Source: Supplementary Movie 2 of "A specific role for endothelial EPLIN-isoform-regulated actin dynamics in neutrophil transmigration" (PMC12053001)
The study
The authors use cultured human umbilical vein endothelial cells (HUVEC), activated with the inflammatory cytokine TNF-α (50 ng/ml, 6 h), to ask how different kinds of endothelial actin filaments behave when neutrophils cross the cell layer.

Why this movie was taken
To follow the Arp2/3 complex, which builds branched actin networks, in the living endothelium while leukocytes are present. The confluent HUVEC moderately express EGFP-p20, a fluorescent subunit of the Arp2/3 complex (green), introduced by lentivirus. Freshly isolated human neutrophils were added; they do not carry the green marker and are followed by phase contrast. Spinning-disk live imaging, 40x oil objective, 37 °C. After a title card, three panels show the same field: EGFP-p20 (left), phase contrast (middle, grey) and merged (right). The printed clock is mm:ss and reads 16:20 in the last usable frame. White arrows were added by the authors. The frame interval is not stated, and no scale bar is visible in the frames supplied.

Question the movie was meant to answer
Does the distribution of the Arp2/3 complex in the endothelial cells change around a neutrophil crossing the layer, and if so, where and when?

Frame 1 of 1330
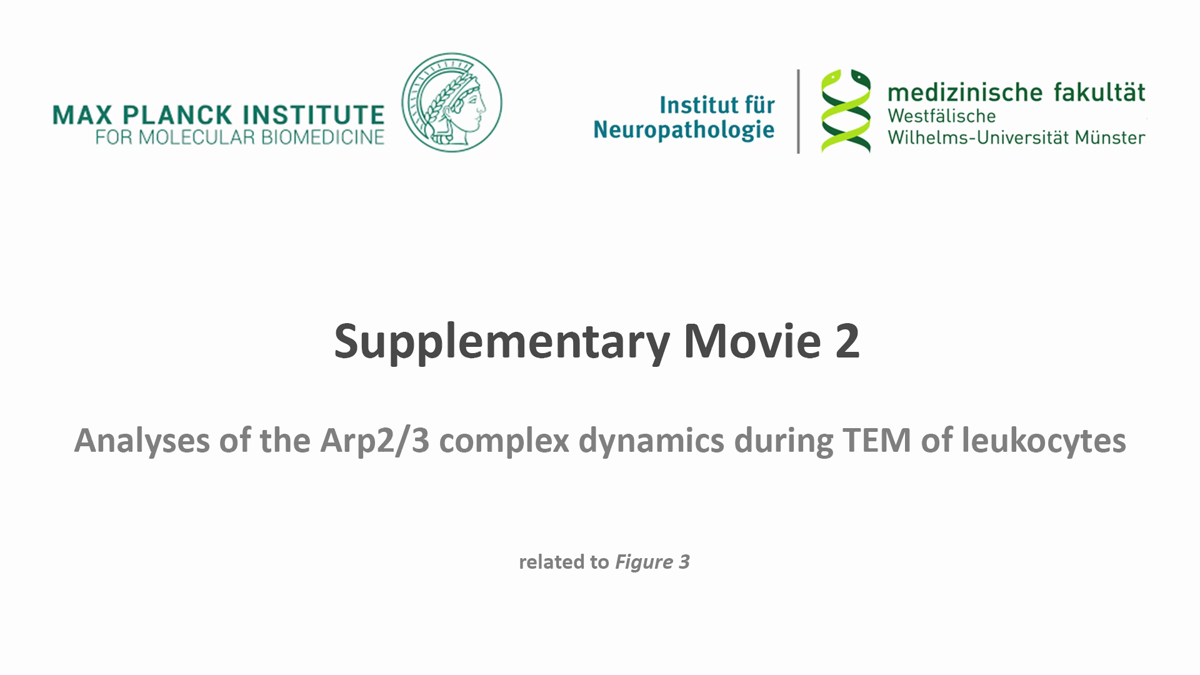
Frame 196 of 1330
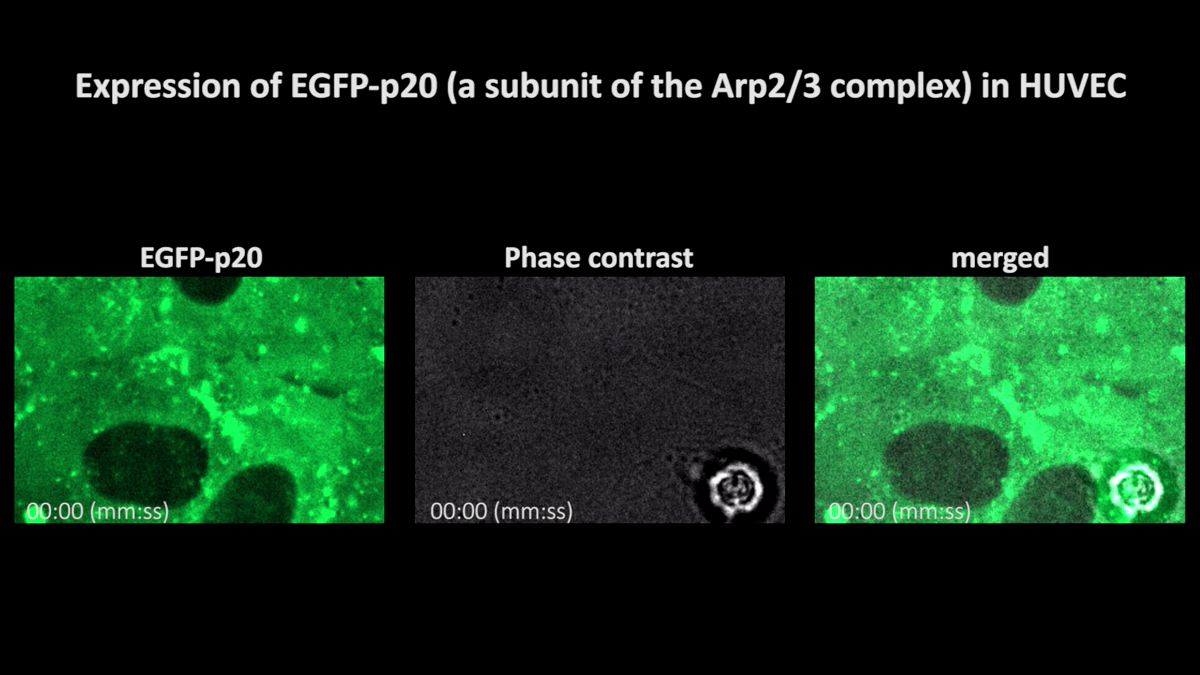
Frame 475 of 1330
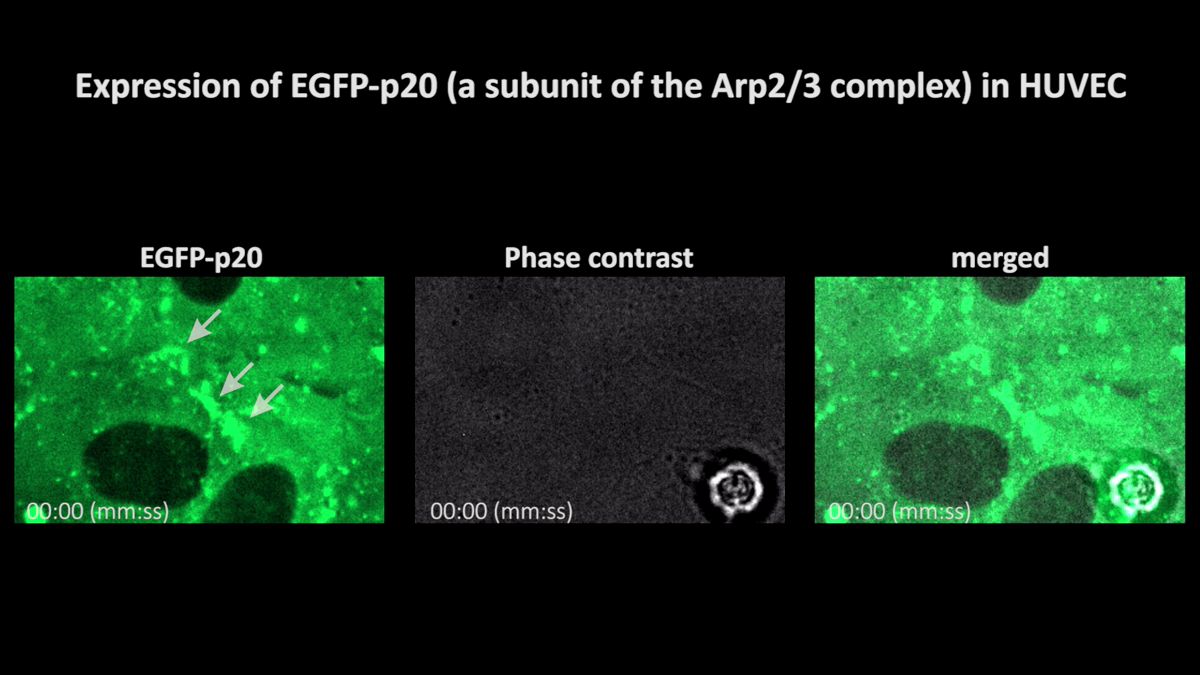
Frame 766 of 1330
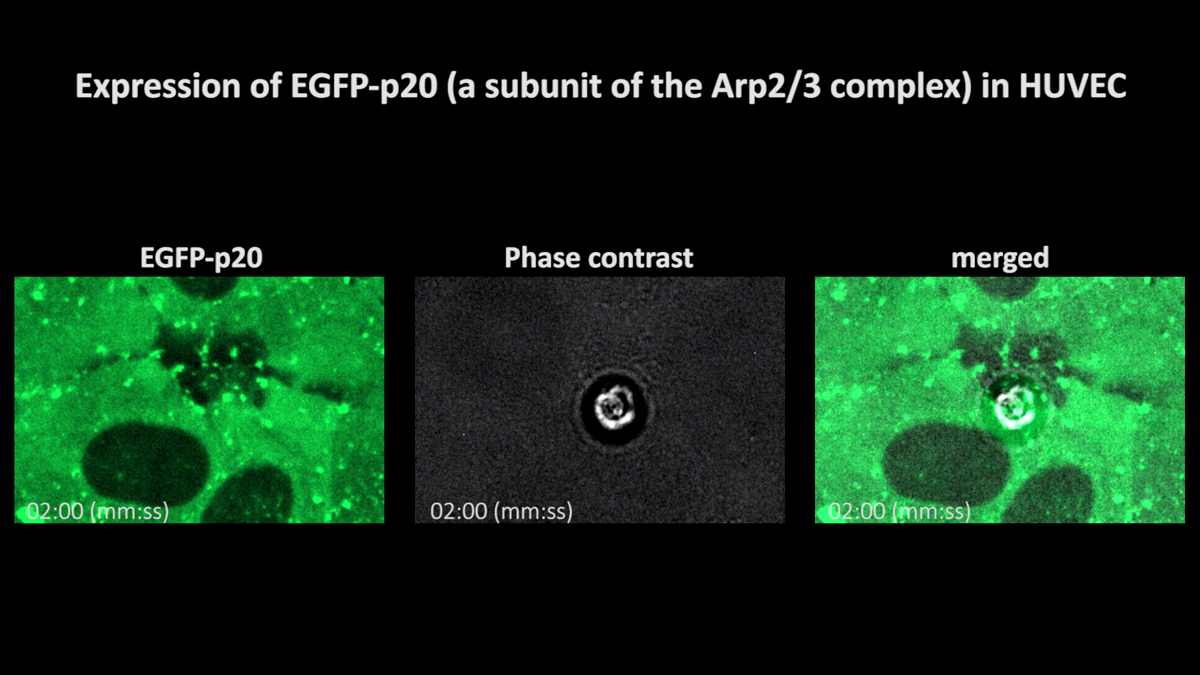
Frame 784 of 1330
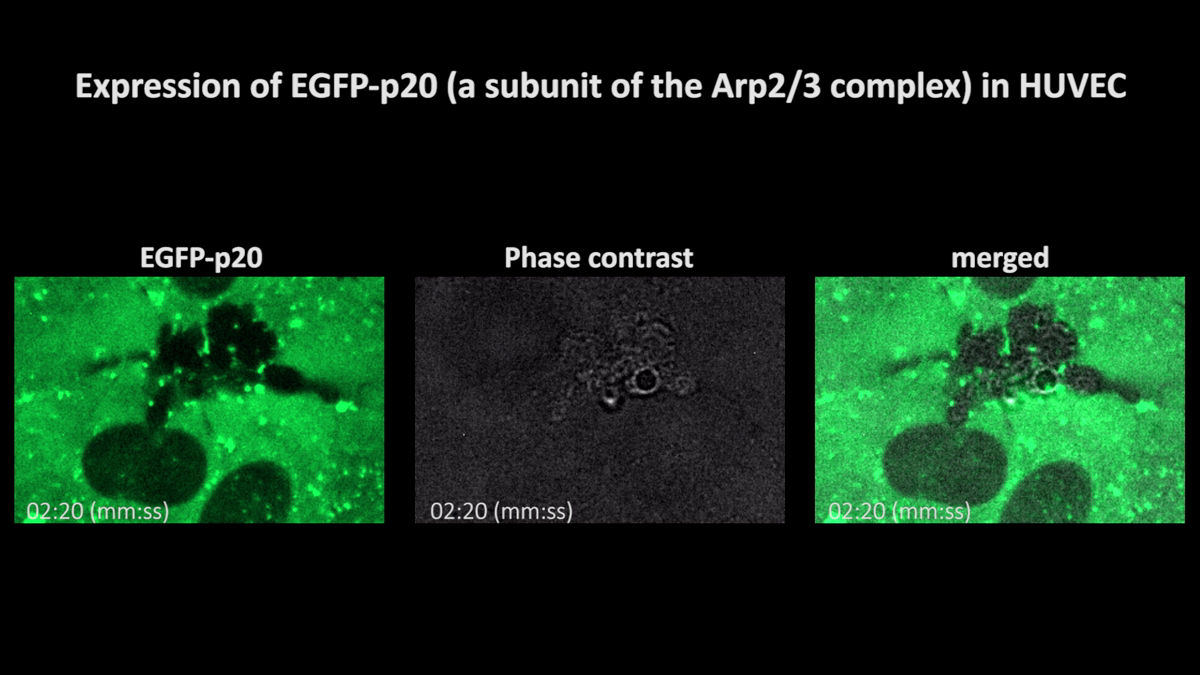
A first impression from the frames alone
Arp2/3-rich border patches mark the future exit region, then decline before the sheet opens. Seen: at 00:00 EGFP-p20 patches lie on the ground where the gap opens at 01:40, while the round neutrophil is elsewhere. By 01:00 most of the patch signal has faded, apart from one compact plaque, before any gap is visible. Known: junction-associated lamellipodia turn over within minutes, and protruding junctions have been reported as preferred exit sites. Inference: the winding-down phase, rather than peak protrusion, may be when the border gives way. One event cannot separate this from coincidence.

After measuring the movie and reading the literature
Fading endothelial patch near neutrophil exit: likely coincidence
In the one crossing recorded (1 of 1), branched-actin patches on the endothelial border shrank before the neutrophil's dark footprint appeared, but the exit lay no closer to the first patches than about half of the border did, and the nearest patch was still bright in the last image before it, so the movie does not show that a fading patch marks or opens the exit.

When a neutrophil leaves a vessel it must find a place where neighbouring endothelial cells let go. The first reader saw Arp2/3-rich patches on a border before a crossing and proposed that their fading marks when the border gives way. The decisive tests, many aligned crossings and a VE-cadherin marker, cannot be run: the movie holds one crossing and no VE-cadherin, and the paper's other movie uses another protein.

The fading is real in that one crossing. Patch area in a fixed box was 13.2, 14.5, 7.5, 8.9 and 2.4 µm² over the five images before the dark zone. Control regions, registration and signal beneath the neutrophil were steady, so bleaching, drift and shading are excluded. Timing is coarse, because one image carries two times and two images share one.

The spatial claim does not hold up. At 0 s the exit was 2.9 µm from the nearest patch, and 51 % of the border was as near. The best later value, 9 % for large patches at 20 s, is one of nine comparisons. Only 8-12 % of the first patch area lies on the first dark footprint, although the rounded neutrophil later rests on the largest patch. Darkening starts at a notch where three cells meet; another corner lay closer to a patch and was not used.

The temporal claim is also weaker than stated. The plaque closest to the exit shrinks but stays saturated in the last image before the dark zone. Most shrinkage overlaps the neutrophil's approach, though some break-up at 20 s precedes visible contact. The dark zone is probably the neutrophil spreading under the sheet, so the real opening time is unknown.

Of 16 later patch tracks that ended on intact ground, 14 had no nearby dark zone within 80 s. No neutrophil was entering there, so collapse alone is merely not sufficient. Against this reading, plaque pixels before the crossing did darken more than distance-matched ones (786 vs 191 px), all in one event; afterwards they darkened less.

The simplest account is routine lamellipodial turnover with entry at a nearby corner. Protrusions at exit sites before adhesion were quantified in PMC8437435. PMC12454053 describes alternating gaps and Arp2/3 lamellipodia with tricellular exits. The source paper arrows this plaque in Fig. 3A and calls such signals docking structures, without remarking on the fade. What remains new is the order 'patch wanes, then exit', not found in print, seen once, cause untested.

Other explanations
(a) Patch collapse is the permissive step, as the first reader inferred (about 7 %). For: total area falls before the dark zone; over the first five images plaque pixels became dark within 60 s at 0.181 against 0.086 for other pixels, and exceeded distance-matched expectation (786 vs 191 px), but these are correlated pixels of one event. Against: the border null (51 % at 0 s); the nearest plaque is still saturated just before the dark zone; 14 of 16 later collapses had no nearby opening; after the crossing plaque pixels darken less than distance-matched pixels (20 s: 1086 vs 2177; 60 s: 2906 vs 3741). No neutrophil was seen entering at those later sites, so they test sufficiency only.
(b) The persisting plaque is a neutrophil-induced docking structure (about 15 %). For: the authors arrow it near the attachment site and call p20 signals at attachment docking structures. Against: the ring is present at 20 s, when the visible neutrophil edge is still several µm away.
(c) Three-cell corner chosen regardless of patches (about 10 % as sole cause, otherwise part of the best explanation). For: position of the first dark spot and gap or tricellular exits in the companion paper. Against: three corners were available and one was used, so n = 1 cannot show preference.
(d) Bleaching, drift, focus or shading (under 3 %): excluded by control regions, registration and the shading test.
(e) Clock or splice problem: the neutrophil jumps about 15 µm between the first two images and labels are irregular, so the first interval may be longer or another neutrophil may be seen. This weakens every timing claim.

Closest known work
Nearest: PMC8437435 (opened): junctional membrane protrusions, reduced by Arp2/3 inhibition and Arp3 silencing, mark neutrophil exit sites; ruffles are present 'already before PMN adhesion'; N = 3 experiments, about 10 or more crossings each. Same: protrusive border precedes exit. Differs: membrane marker, under flow; no decline before opening in the passages read. Left as new: only the order 'patch wanes, then exit', seen once and not supported as more than coincidence.
PMC12454053 (opened), same group: gap/JAIL cycles in TNF-treated HUVEC with EGFP-p20 and VE-cadherin-mCherry; neutrophils leave at VE-cadherin-poor gaps and tricellular junctions with p20-positive docking-like protrusions, followed by JAIL sealing. Same: marker, cells, alternation of protrusion and gap. Differs: gaps are said to trigger JAIL; patch decline as predictor of exit not found in the passages read.
PMC7815704 (opened): JAIL are 1-5 µm long, act over about 5 min and retract; proposes testing whether local JAIL inhibition plays a role in transmigration, close to the first reader's idea.
PMC8121105, PMC11294460, PMC4737874 (search abstracts only): tricellular or multicellular exits for T cells and dendritic cells; contractile actin pores for neutrophils.

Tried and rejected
Tests the claim needs: (1) Is the exit closer to patches than random border? Run: no at 0 s (51 % as near), weak at 20 s (20 %, or 9 % for large patches, uncorrected). (2) Do other collapses lead to openings? Run: 14 of 16 did not. (3) Alignment of many crossings to local p20: cannot be run, one crossing only. (4) VE-cadherin to date the real opening: cannot be run, not in the movie. (5) Perturbation for cause: cannot be run.
Rejected artefacts: bleaching, focus, drift, shading by the neutrophil. Rejected: patch lying exactly on the first footprint (8-12 % overlap); plaque pixels as general predictors of opening after the crossing, although the same analysis does show an excess before it, so it can see an effect. Not proven: an early notch as a pre-existing gap.
Faults corrected: first montages cropped the upper field (redone 13); first predictor run returned nothing (repeated 29); the neutrophil mask at 80 s caught an illumination edge (replaced 30).

